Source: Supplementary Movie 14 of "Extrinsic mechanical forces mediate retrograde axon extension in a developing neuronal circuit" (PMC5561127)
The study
The authors film living zebrafish embryos to learn how the olfactory placode, a cluster of early neurons beside the brain, takes shape and forms its first axons. They use drugs, cell transplants and laser cuts to test what moves the cells.

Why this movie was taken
Nuclear shape can serve as a readout of mechanical stress. Cells close to chosen nuclei in the placode centre were killed with a two-photon laser in ngn1:gfp embryos at 14–18 somites. Green: GFP in early-born placode neurons (also in some brain cells). Magenta: H2B-RFP, all injected-RNA-labelled nuclei. Two panels side by side, probably two separate ablations. The dashed line on the first frame probably marks the brain surface (brain to its left), and the white U-shaped outline probably the ablated region; the available caption does not explain them. The printed clock runs from 0 to 16 s; whether it applies to both panels is not stated. Scale bar (green) length not given.

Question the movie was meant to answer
Does killing neighbouring cells affect the shape of nearby nuclei in the placode centre, and if so how and how soon?

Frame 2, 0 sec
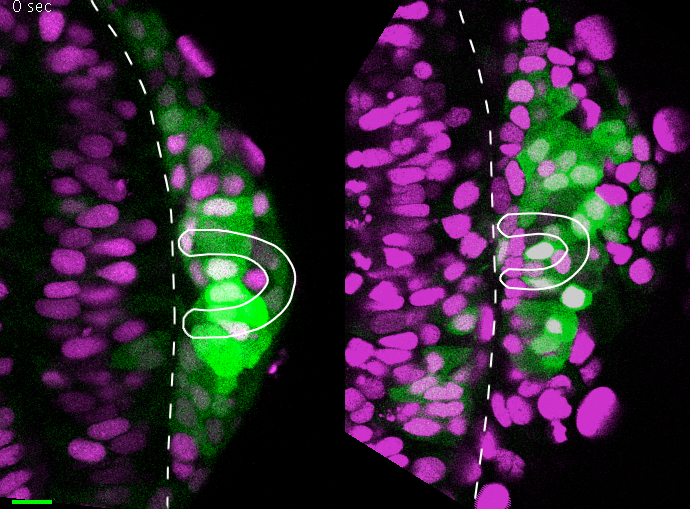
The olfactory placode is a compact cluster of early neurons and their precursors lying against the brain. H2B-RFP marks nuclei in placode, brain and covering cells alike, while ngn1:gfp picks out the early-born placode neurons, plus some brain cells. Other work in zebrafish shows that placode cells converge from both ends of the cluster along the brain toward its centre, and that central cell bodies move away from the brain while their axons stay anchored at its surface. Such crowding could squeeze the central cells. A nucleus is a deformable body coupled to its surroundings through cytoplasm and cytoskeleton, so its shape can report that load.

At this moment the tissue looks intact, with no gap or debris inside the outlines. Several GFP-positive nuclei in the centre, including those cradled by the U, are ovals with their long axis pointing from brain to skin and their short axis parallel to the brain surface. That fits compression along the brain, but pulling toward and away from it, or an intrinsic cell shape, could look the same. Killing cells in the U would remove neighbours on both flanks and the outer side, leaving the brain side attached. If neighbours are squeezing these nuclei, they should round up within seconds, too fast for growth or gene expression; an intrinsic shape should persist.

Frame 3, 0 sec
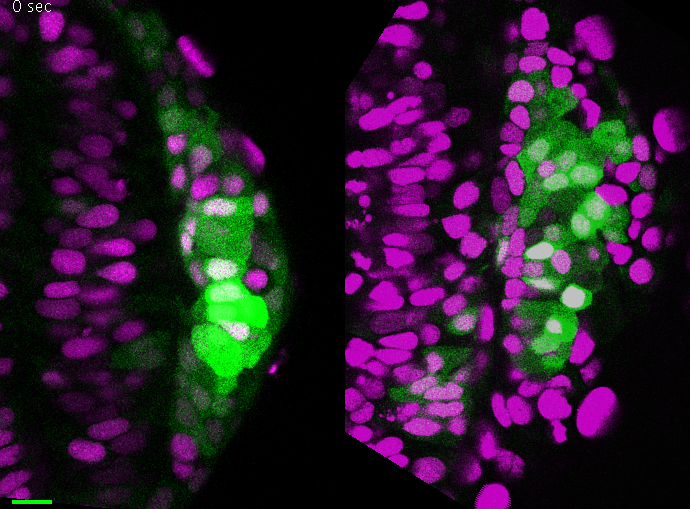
The placode has not changed: the clock still reads 0, and every nucleus keeps its place and shape with only the outlines gone, so this is still the pre-ablation baseline.

The uncovered cells show that nuclear shape depends on position. In the first embryo, the central GFP-positive nuclei are flattened along the brain axis, with their long axes toward the skin, while several nuclei at the brain border lie lengthwise along its surface. A GFP-negative nucleus just outside the central neurons is nearly round. So any load is probably local and directional rather than a uniform squeeze, although cell type could also contribute. In the second embryo, a very thin GFP-positive nucleus lay under one arm of the outline, so it may be among the cells targeted.

Many brain nuclei are also elongated toward the brain surface, as is usual for slender neuroepithelial cells. Elongation alone therefore cannot prove compression by neighbours; only the response to killing them can test that.

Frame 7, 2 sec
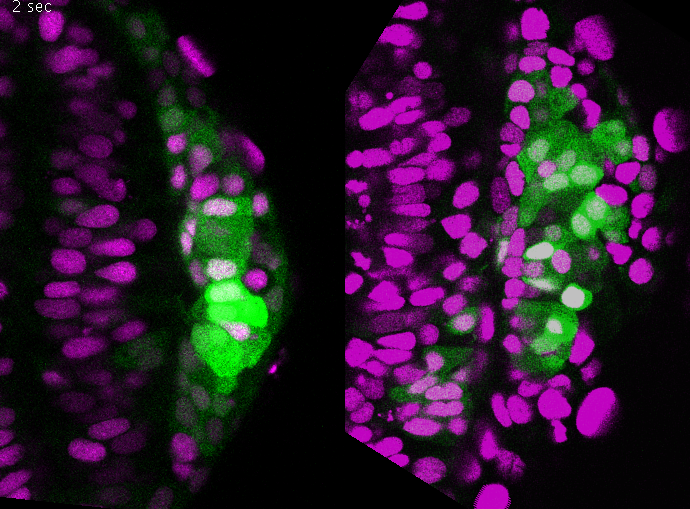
The placode is still in its resting state: over these 2 s no cell in either embryo loses its GFP or H2B-RFP, and no gap or debris appears, so there is no sign yet that a cell has been killed. The central GFP-positive nuclei keep their flattened shape, with the long axis still pointing from brain to skin, and the nearly round GFP-negative nucleus beside them in the first embryo stays round. In the second embryo, the thin GFP-positive nucleus also remains thin; slight differences there are no larger than noise or a small focus shift.

This stability shows that the shapes do not fluctuate on a scale of seconds. A squeezed nucleus could hold still like this if its neighbours' push is balanced by its own stiffness, but so could a nucleus whose shape is intrinsic, so the baseline does not separate the two. It does mean that abrupt rounding after ablation would stand out from normal nuclear movement.

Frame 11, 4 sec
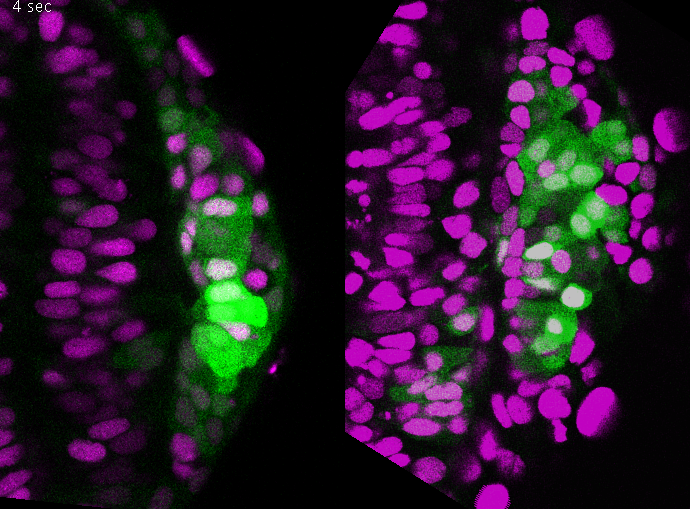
The placode is still at rest: in both embryos the neurons and their neighbours keep their GFP and H2B-RFP, no gap opens, and no nucleus rounds up. The small differences around the brightest GFP-positive cells of the second embryo amount to no more than noise or a slight focus shift, so the laser has not yet visibly killed any cell. The baseline of stable nuclear shape now spans about 4 s.

The packing in the first embryo shows how such shapes might be held. Flattened nuclei lie stacked between GFP-filled cell bodies, and one GFP-positive nucleus is a wedge tapering toward the brain, fitted between two bulky neighbours. A nucleus probably takes up the space its cell is allowed, so these outlines suggest that neighbours shape it. A stable wedge could also reflect the cell's own cytoskeleton, and only removing the neighbours would separate the two.

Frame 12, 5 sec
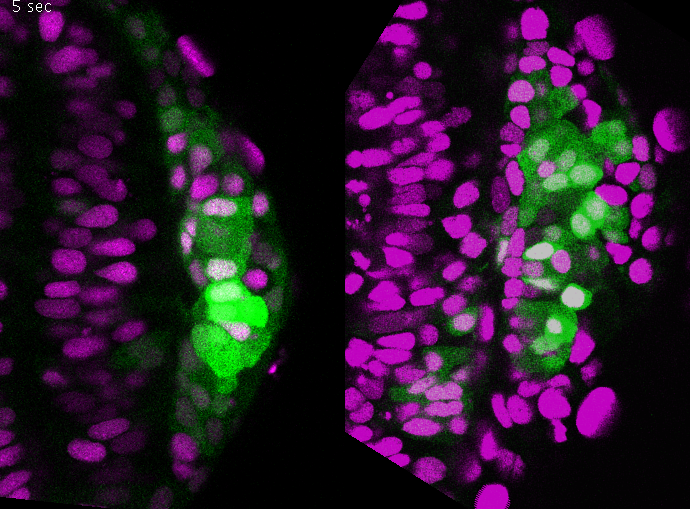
The placode remains at rest: in both embryos the neurons and their neighbours keep their GFP and H2B-RFP, no gap opens, and the central nuclei stay flattened with the long axis from brain to skin. The thin GFP-positive nucleus in the second embryo is still thin. The slight softening of one large GFP-positive cell in the first embryo is within noise or a small focus shift, so no killing is visible yet and the stable baseline now lasts about 5 s. Over that baseline the length-to-depth ratio of each spared-to-be nucleus varies by only 1 to 2%.

In the second embryo, a faint, short GFP-positive strand lies just on the brain side of the drawn brain surface, close to the placode. It is possibly a fine neuronal process, though I cannot trace it to a cell body in the placode or the brain. If central neurons are tethered on the brain side, tension along that axis could help hold their nuclei elongated alongside any squeeze from the flanks, so rounding after ablation would not by itself tell lost pushing from lost pulling.

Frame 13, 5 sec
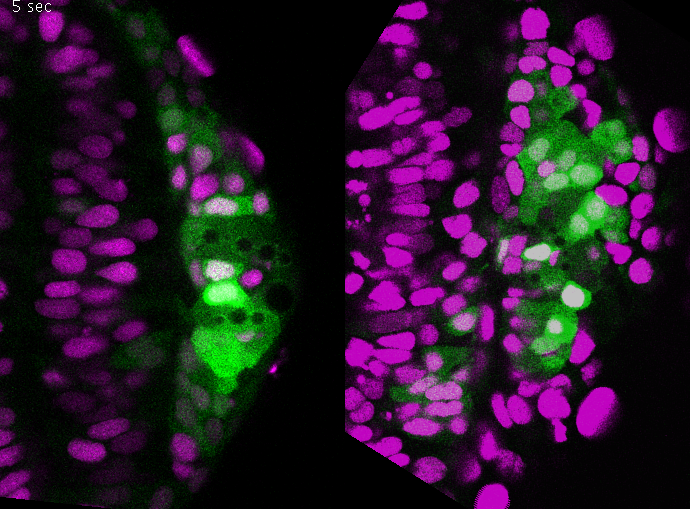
The laser has now disrupted cells around the central nuclei in both embryos. In the first, rows of small round voids, probably laser-made cavities, cross both flanks, with a larger one on the skin side. The brightest GFP-filled neuron has lost its compact body, the wedge nucleus is reduced to a remnant, and dim GFP fills the damaged zones, as expected if membranes ruptured and GFP leaked out. In the second embryo the thin GFP-positive nucleus is reduced to a faint trace, and the rounded nucleus capping the bright elongated one on its skin side shrinks to a sliver. Bleaching may add to the loss of signal but would not make voids.

The spared GFP-positive nuclei keep their GFP, so their cells are probably intact. They have hardly moved and are still flattened, the one facing the upper void row with its shape unchanged, its partner and the bright nucleus of the second embryo about 4% less elongated. The GFP-negative nucleus beside them has been pushed inward and turned more oval, its length-to-depth ratio rising from about 1.2 to 1.4, perhaps squeezed by the large skin-side void next to it. Any relaxation is only starting. The clock still reads 5 s, so the true delay is uncertain.

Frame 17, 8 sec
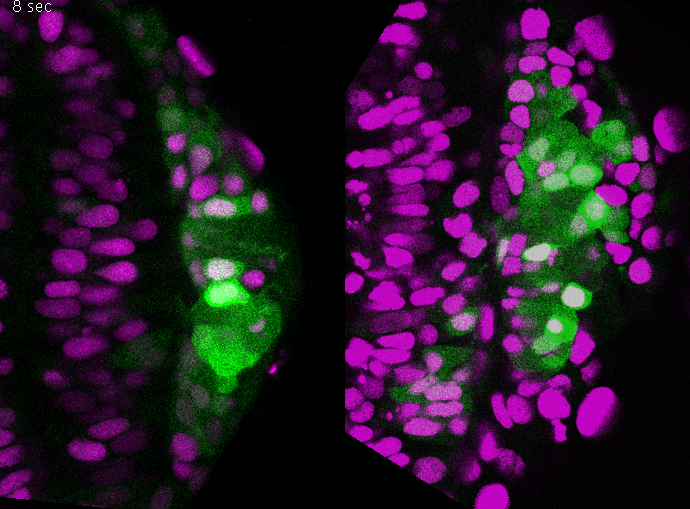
The laser-made voids close while the spared central nuclei begin to round. In the first embryo the small voids vanish within about a second of the clock and the larger skin-side one fades more gradually. This fits cavitation bubbles collapsing or dissolving, so they were not lasting gaps left by dead cells. Diffuse GFP fills both flanks, probably lysed cytoplasm, which may still occupy space and carry some pressure.

The nucleus facing the lysed flank falls from a length-to-depth ratio of about 1.5 before ablation to 1.4, and the flat GFP-positive nucleus across that flank from 1.95 to about 1.87. Their partner, against the bulky injured mass, falls from 1.7 to 1.6 by getting shorter, not deeper. In the second embryo the bright nucleus beside the damage is still clearly elongated but has dropped from 1.78 to 1.70. Each change is only 4 to 6%, yet all go the same way, while brain nuclei away from the damage show no such trend on average. The GFP-negative nucleus, made oval by the ablation, also starts to recover.

The remnant on the damaged flank drifts toward the skin, as expected of something floating in disrupted cytoplasm. In the second embryo a neuron at the edge of the damage steadily loses GFP but keeps its H2B-RFP nucleus, so its membrane is probably leaking.

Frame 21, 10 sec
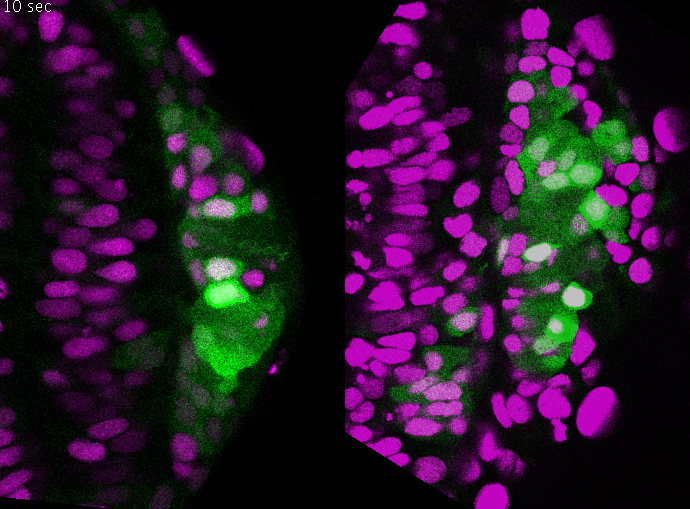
The nuclei that border the lysed flank of the first embryo keep rounding slowly while the injured mass on the other flank swells. The spared nucleus facing the lysed zone eases only slightly further, to a length-to-depth ratio of about 1.38. The flat GFP-positive nucleus across that zone, damaged on one side only, changes more, from about 1.87 to 1.80. Their partner against the bulky mass holds at about 1.6. So the nuclei with lysed cytoplasm on one flank are the ones still relaxing, as expected if the lost neighbours had been pressing on them.

The bulky GFP mass dims and evens out as its edge creeps toward the skin, carrying the nuclear remnant with it. This fits GFP diluting through injured cells that are taking up water, or spreading as their contents mix, though leakage could contribute. A swelling mass could keep pressing on the partner, which is a guess, since the cells could also differ intrinsically.

In the second embryo the bright nucleus changes little over these 2 s and remains elongated at about 1.68. The leaking neuron at the edge of the damage goes on losing GFP around an intact-looking nucleus, while neurons next to it stay bright, so bleaching does not explain the loss.

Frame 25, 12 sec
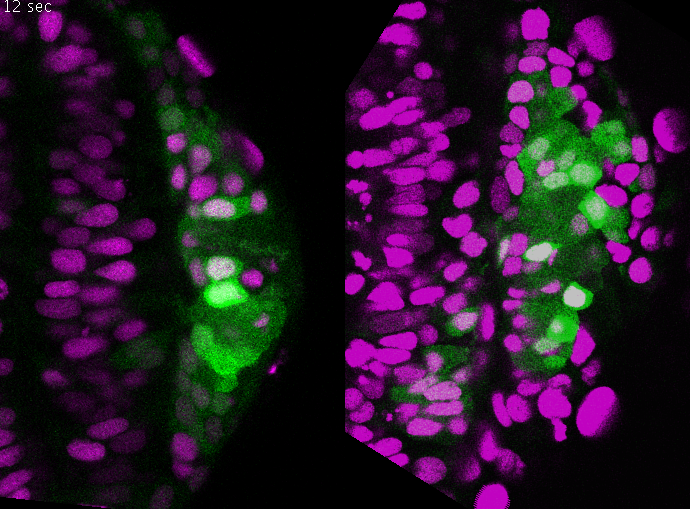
Rounding in the first embryo continues through this interval. The spared nucleus facing the lysed zone goes from a length-to-depth ratio of about 1.38 to 1.32, getting deeper along the brain axis as it shortens, with its cross-section area nearly constant. The flat nucleus on the far side of the lysed zone goes from about 1.80 to 1.73 in the same manner, and the two have moved slightly closer together as the zone between them narrows. Their partner against the bulky mass stays at about 1.6. A shape that relaxes over several seconds with its area kept is what a nucleus freed from a sideways squeeze would show, with the surrounding cytoplasm damping the recoil.

The injured mass changes little, its GFP dimming and its skin-side edge creeping outward by a trace, consistent with continued swelling and dilution.

In the second embryo the bright nucleus eases only slightly, to about 1.66. Slight changes in the outlines there also affect brain nuclei far from the ablation, so a small focus drift is probably adding to them. The leaking neuron's GFP now levels off at about half its starting signal. The remaining elongation of the spared nuclei could be intrinsic, held by tension toward the brain, or maintained by lysed material still filling the flanks.

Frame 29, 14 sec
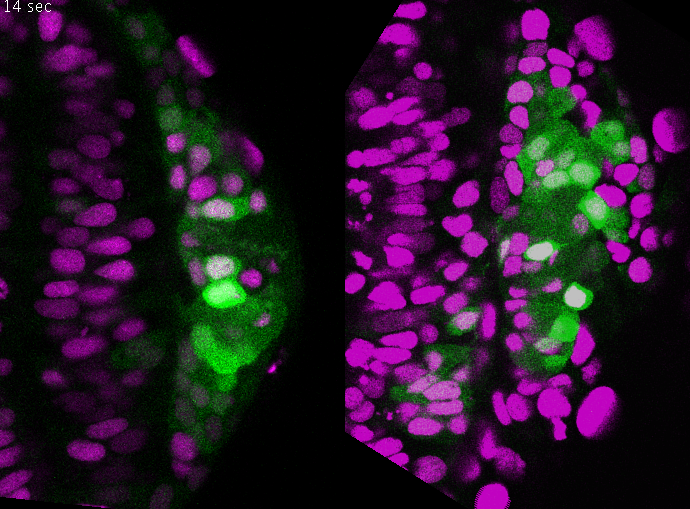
The spared nucleus facing the lysed zone has reached a plateau in the first embryo, holding at a length-to-depth ratio of about 1.33, and its partner against the injured mass holds at about 1.6. The flat nucleus across the lysed zone is close to settling too, at about 1.7 compared with 1.95 before ablation. Shape change is therefore nearly over here some 9 s of clock after the cut, while a slower movement goes on: the two nuclei facing each other across the lysed zone continue to draw together. The flank is probably closing as lysed material thins and neighbours move in, though a small change of focal plane could contribute.

In the second embryo the bright nucleus is less elongated again, at about 1.6, but the plane is shifting. One GFP-positive neuron near the skin side gradually loses its distinct H2B-RFP nucleus, until its GFP looks nearly even throughout. It keeps its GFP and its outline, which argues against rupture. A round nucleus beside it at the brain border brightens over the same period, so the nuclei are probably passing through the focal plane, either by tissue drift or by slight settling after the damage; one plane cannot separate these. Part of the bright nucleus's change may come from the same shift.

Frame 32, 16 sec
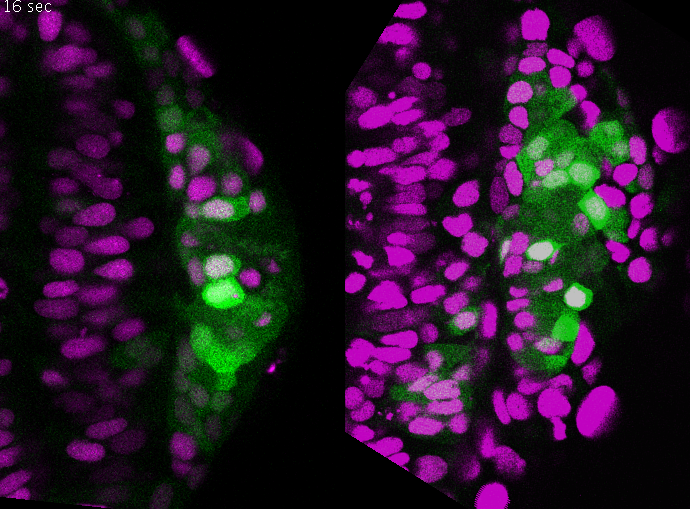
The first embryo ends at its new balance: the spared nucleus facing the lysed zone stays at a length-to-depth ratio of about 1.34, the nucleus across that zone at 1.70 and the partner against the injured mass at 1.60, all below their values before ablation. The lysed flank still narrows slightly between the two nuclei that face each other.

In the second embryo the bright nucleus rounds visibly, from about 1.6 to 1.5, shortening and deepening with little change in area; it remains an oval, but is about 17% less elongated than before ablation. Much of that fall comes in the last second or two, when nuclei across this embryo are shifting through the plane, so I cannot tell late relaxation from a new slice through the same nucleus. The neuron that lost its distinct H2B-RFP nucleus keeps its GFP and compact outline, which again argues against rupture.

Killing neighbours was thus followed by modest rounding of nearby nuclei in both embryos. In the first it started within seconds and then levelled off. That timing favours passive release of a load borne by neighbouring cells over growth or gene expression, and steady shapes before ablation make chance fluctuation unlikely. The remaining elongation could reflect tension toward the brain, intrinsic shape or incomplete unloading.

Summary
The olfactory placode is a crowded cluster of neurons beside the brain, where the shape of a nucleus can reflect loads passed through its cell by neighbours and attachments. From 0 to 5 s the tissue was stable: central GFP-positive nuclei were ovals flattened along the brain axis, with the long axis from brain to skin. Between two frames that both read 5 s, the laser disrupted cells on the flanks and skin side. Small voids, probably cavitation bubbles, appeared, targeted nuclei disappeared or shrank to remnants, and diffuse GFP filled the damaged zones. The voids were mostly gone by about 8 s, and no open gap remained. In the first embryo, the two nuclei facing each other across the lysed flank rounded from 5 s to about 11 to 14 s (length-to-depth ratio about 1.5 to 1.3, and 1.95 to 1.7), then levelled off, while drawing slightly closer together. Their partner against the injured mass only shortened (1.7 to 1.6). In the second embryo the bright spared nucleus went from about 1.8 to 1.7 by 8 s and to 1.5 by 16 s, the last part while the focal plane was shifting. A neuron at the edge of that damage lost about half its GFP over several seconds but kept its nucleus.

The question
Yes, modestly. Killing neighbours was followed by rounding of nearby central nuclei, starting within about 3 s of clock and, in the first embryo, largely complete about 6 to 9 s after the cut; any pause hidden at the cut would add to this. By 16 s elongation had fallen by 6 to 13% in three nuclei of the first embryo and about 17% in one of the second. Shapes had varied by only 1 to 2% before the cut, and brain nuclei away from the damage did not round on average. In both nuclei facing the lysed flank, and in the second embryo's nucleus, shortening came with deepening at nearly constant area, consistent with release of a squeeze along the brain axis. The nuclei stayed oval, so the release was partial or some of the elongation is intrinsic. Lost tension, focus shift (especially late in the second embryo) and direct laser damage could contribute. More embryos, in three dimensions and with unablated controls, are needed.

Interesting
First, the placode did not collapse after cell death; in the first embryo its damaged side bulged toward the skin. Lysed contents may swell while held in by the covering cells, which could keep loading survivors. I am fairly sure of the bulge, less of the cause. Volume imaging with an injected extracellular dye, or changed osmolarity, would test it.

Second, nuclei responded according to what lay beside them: the two facing the lysed flank became shorter and deeper, one of them despite damage on one side only, while the partner against the bulky mass shortened without deepening. Load may be passed from cell to cell, or nuclear stiffness may differ. Confidence is moderate for the pattern, low for the cause, with three nuclei. Ablating one flank at a time and measuring in 3D, with lamin levels altered, would help.

Third, a GFP-positive neuron in the second embryo lost its distinct H2B-RFP nucleus by 16 s yet kept its GFP and outline. Its nucleus probably left the focal plane, as another nucleus beside it came into view; death without rupture is less likely. Fast z-stacks with a membrane-integrity dye would tell.

